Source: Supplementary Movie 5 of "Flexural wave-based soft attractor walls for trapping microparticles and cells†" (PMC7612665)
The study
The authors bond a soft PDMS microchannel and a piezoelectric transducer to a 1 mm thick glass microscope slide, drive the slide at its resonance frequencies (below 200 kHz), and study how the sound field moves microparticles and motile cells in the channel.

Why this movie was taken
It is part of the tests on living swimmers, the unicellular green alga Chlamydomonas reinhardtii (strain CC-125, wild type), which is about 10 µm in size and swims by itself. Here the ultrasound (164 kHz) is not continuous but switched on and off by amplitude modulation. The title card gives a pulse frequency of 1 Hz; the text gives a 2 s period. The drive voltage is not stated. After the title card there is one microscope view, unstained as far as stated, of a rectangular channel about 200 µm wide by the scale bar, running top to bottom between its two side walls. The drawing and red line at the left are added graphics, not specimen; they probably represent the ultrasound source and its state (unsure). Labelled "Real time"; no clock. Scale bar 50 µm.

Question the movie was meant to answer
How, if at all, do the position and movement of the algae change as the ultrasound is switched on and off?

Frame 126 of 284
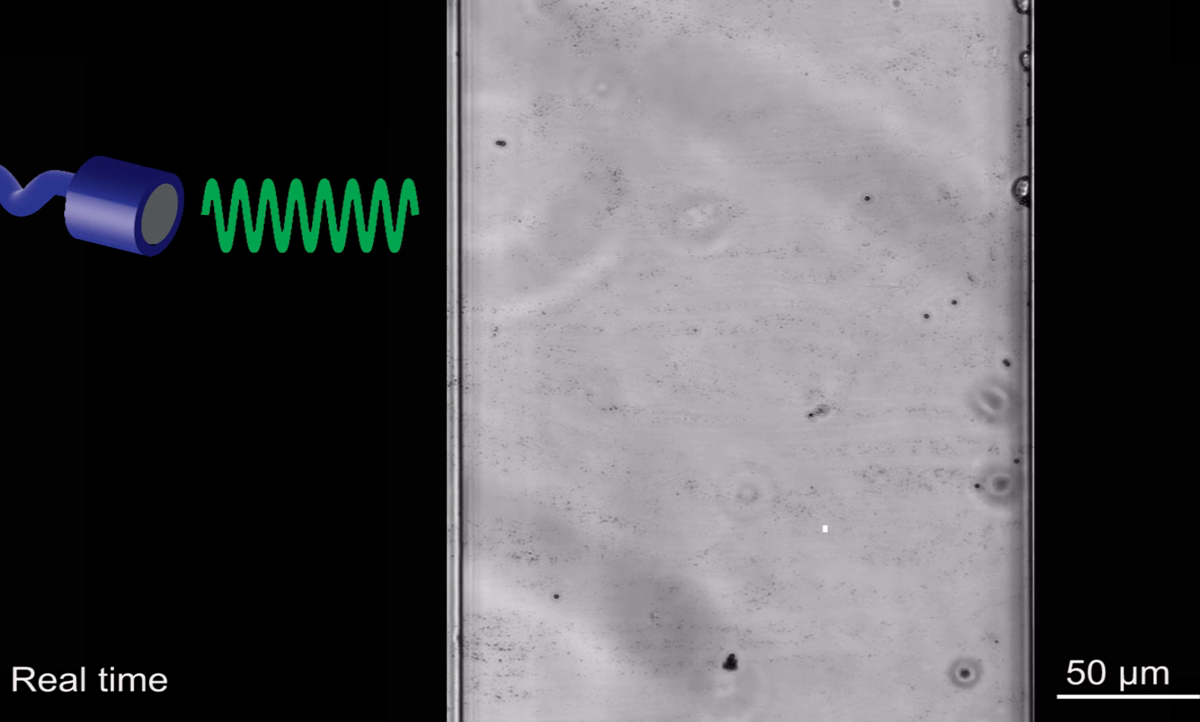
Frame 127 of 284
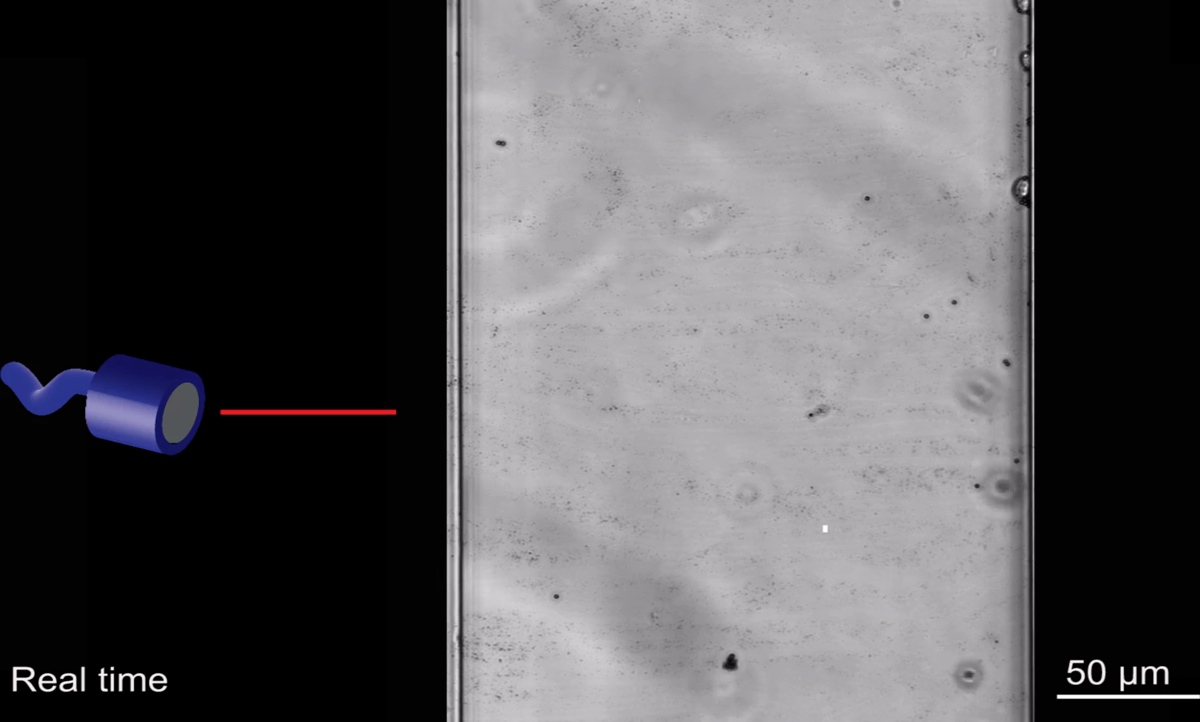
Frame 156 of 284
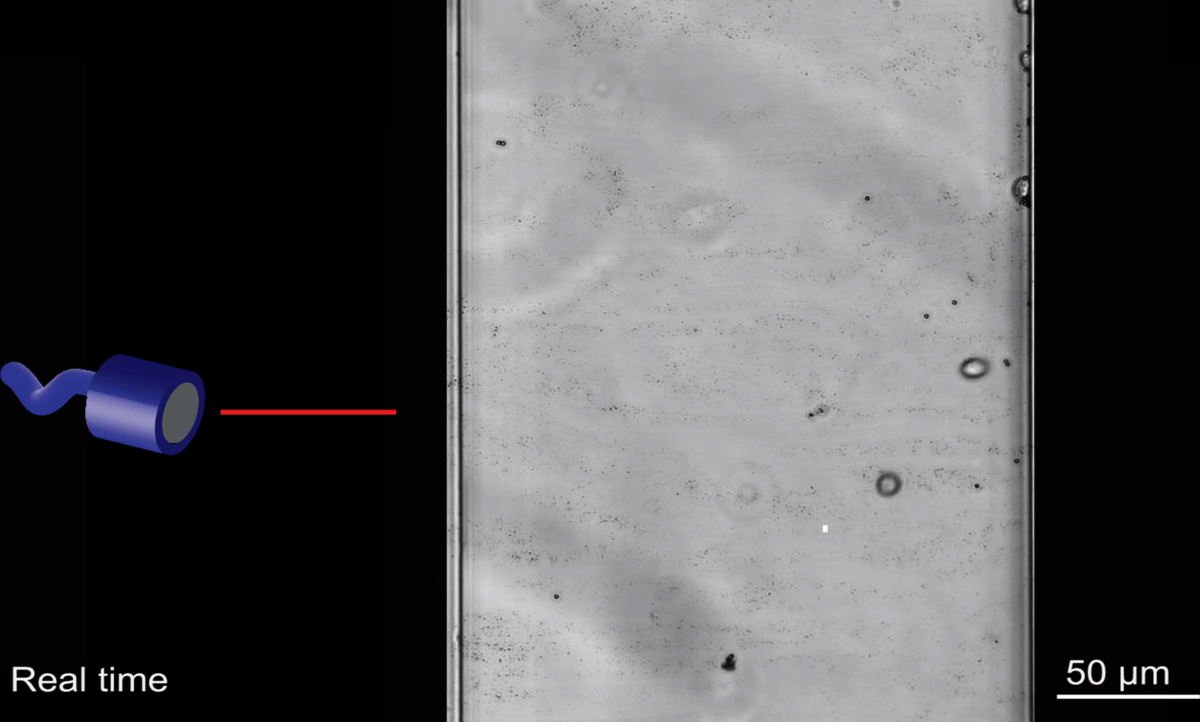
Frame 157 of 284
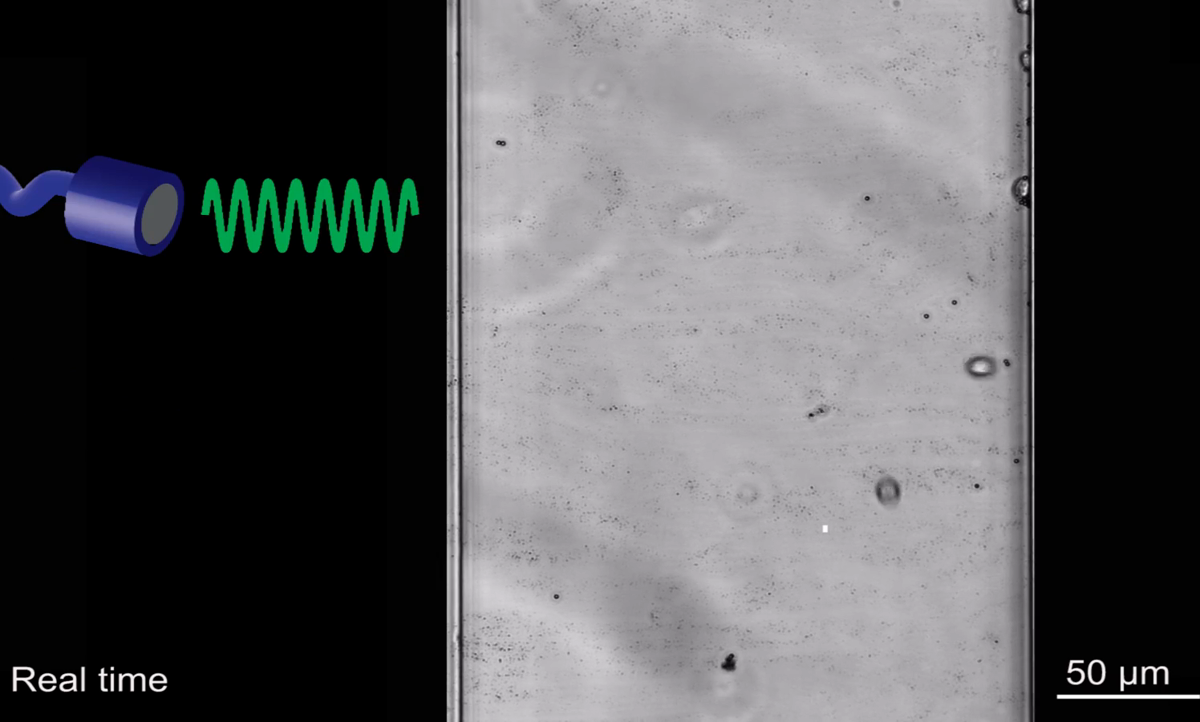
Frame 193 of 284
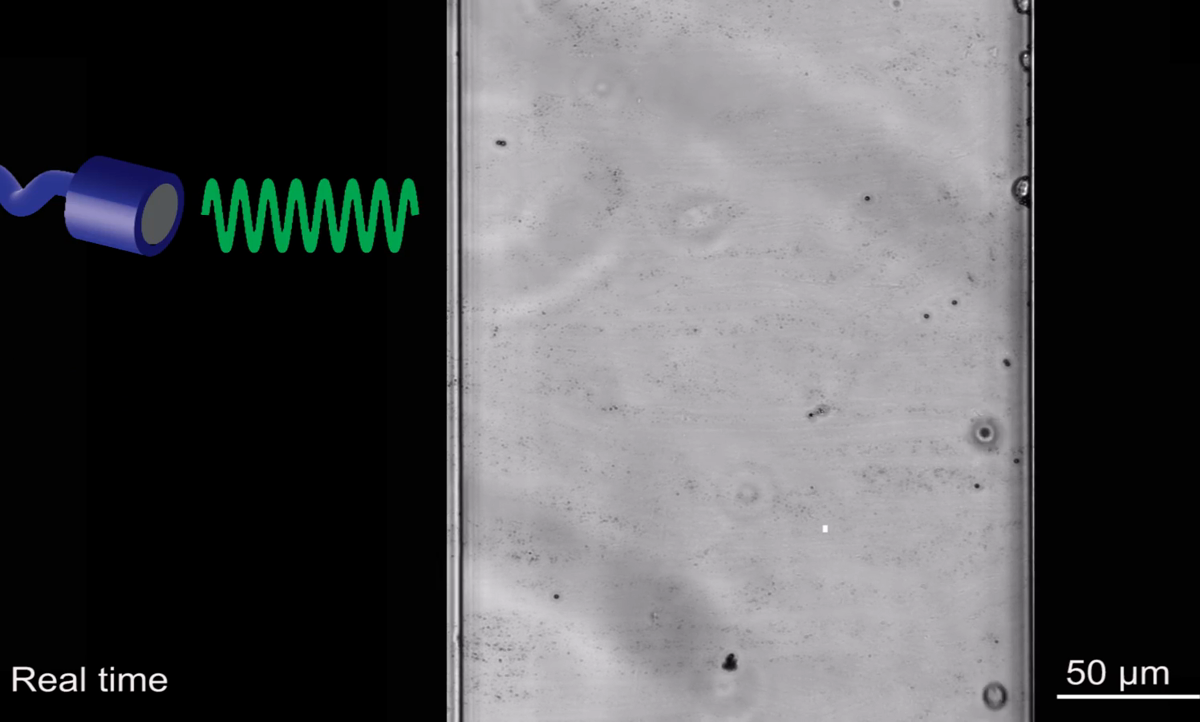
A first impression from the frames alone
The leak from the trap looks local: every marked escape during sound is in the lower part of the channel. In all three sound-on periods the cells that stray are low in the view. One runs down-channel and outward around frames 114-126, two loop out around frames 178-193, and one is swept out around frames 243-251. The upper cell stays near the wall higher up in the second and third periods. Several runs are strongly blurred and reach about 200 µm/s, and one slows as the debris sharpens. A streaming roll fixed in space, carrying cells out at one depth and back at another, would explain this. The alternatives are a stronger or less tiring swimmer, or a wall-avoidance or mechanical shock response. Only about four trips and two or three cells were seen, so chance is possible.

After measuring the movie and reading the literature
Algae loop off the wall anywhere along it
Swimming algae held at a channel wall by strong sound sometimes leave it out of focus and return in focus; in the paper's longer movie all 10 such trips followed did so, spread along both walls, so there is no sign of one weak spot.

Chlamydomonas cells are pushed to a side wall while ultrasound is on and swim away when it stops. The first reader saw some leave during sound, always low in the view, and proposed a roll fixed there.

The runs are real, but the locality is not established. I count five trips by two or three cells: four low and one at mid-height that was missed (frames 105-113). Trapped cells spent 40% of their time in the lower third, so four or more of five would fall there by chance about 9% of the time, even if independent.

Movie S4 gives more trips in a longer view. At 64 Vpp I followed ten complete trips: four in the upper third, two in the middle, four in the lower; seven at the right wall, three at the left. This meets the refuting condition named by the first reader, though in another field.

In all ten, the cell was fainter going out than coming back, at matched distance from the wall. At 40 Vpp this held for only six of ten. Two of two complete low loops in S5 agree. That focus asymmetry is seen. Its cause is untested: depth was not measured and no tracers or immobile cells were filmed at this drive. The best inference is circulation in the channel's depth, in at one height and out at another, with swimming perhaps starting the trip.

Several measurements weaken this. The merged mid-height blob shows no such asymmetry. Sound-off swimming also reaches 150-183 µm/s and can blur. The pulse 3 run fades before the neighbour's release, so it does not show dependence on sound, and it goes farther out than the pulse 2 loops. In S1, beads of similar size reach the wall and stay, under other conditions. A pooled frame test shows some asymmetry at 40 Vpp too.

The source paper already contains the core. Figure 6b draws dashed out-of-focus outward legs closing into in-focus inward legs; Figure 3b simulates vertical vortices with a crossover near this cell size; the text names trap-escape and near-wall streaming. Figure 1c shows trapping only. No map of escapes along the channel was found there or in six searches. What remains new is a small count and the link between two published figures. The finding is ordinary: looping along the wall under strong drive, not a local leak.

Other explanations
1. Fixed local roll low in the S5 view: 8%. For: 3 of 5 trips lie near y 670-714. Against: the other two lie at y about 595 and 470; S4 trips are spread. S4 is another view, so a bias in this one view is not strictly excluded.
2. Swimming alone, including stronger swimmers: 17%. For: sound-off speeds reach 150-183 µm/s (95th-99th percentile 154-183, maximum 241 near a wrongly labelled onset); out-and-back trips also happen at 40 Vpp (10 tracked, outward maxima 57-183 µm/s); beads do not loop. Against: the 10 of 10 focus asymmetry at 64 Vpp.
3. Wall-avoidance or shock response: 5%. No turn or flagellar change is resolved; not directly tested.
4. Contact between cells may start some trips (pulse 1, frames 105-116; pulse 2 near 178); in pulse 3 the departing cell has no neighbour near it. Not tested further.

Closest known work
PMC7612665 (source, opened): nearest. Fig. 6b already draws the blurred-out, sharp-in loops and Fig. 3b simulates vertical vortices. Left over: the count (10 of 10 against 6 of 10 by voltage), their spread along the wall, and the link between the two figures, all small.
PMC7089712 (opened, abstract passage only): radiation force against out-of-plane streaming in 3D bead paths; no swimmers.
PMC8429439 (opened, passages): simulated vortex with size-dependent trapping or circulation; MHz, shaped channel, no cells.
PMC7143328 (not opened, abstract): PDMS cover suppresses bulk rolls, corner vortices possible.
Six searches found no map of alga escape along an acoustic wall trap.

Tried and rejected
Locality: tested by occupancy and by S4 trip positions; not upheld. Frame-pooled contrast test has tiny p values from dependent frames and was replaced by the per-trip count. In that pooled test 40 Vpp also showed dimmer outward frames (135 against 197), which weakens the voltage contrast. The claim in my first draft that the pulse 3 run stops with the sound was withdrawn: it fades earlier. Repeated or spliced frames do not explain the runs. Tracks merge in pulse 1, so frames 105-116 were read by eye.

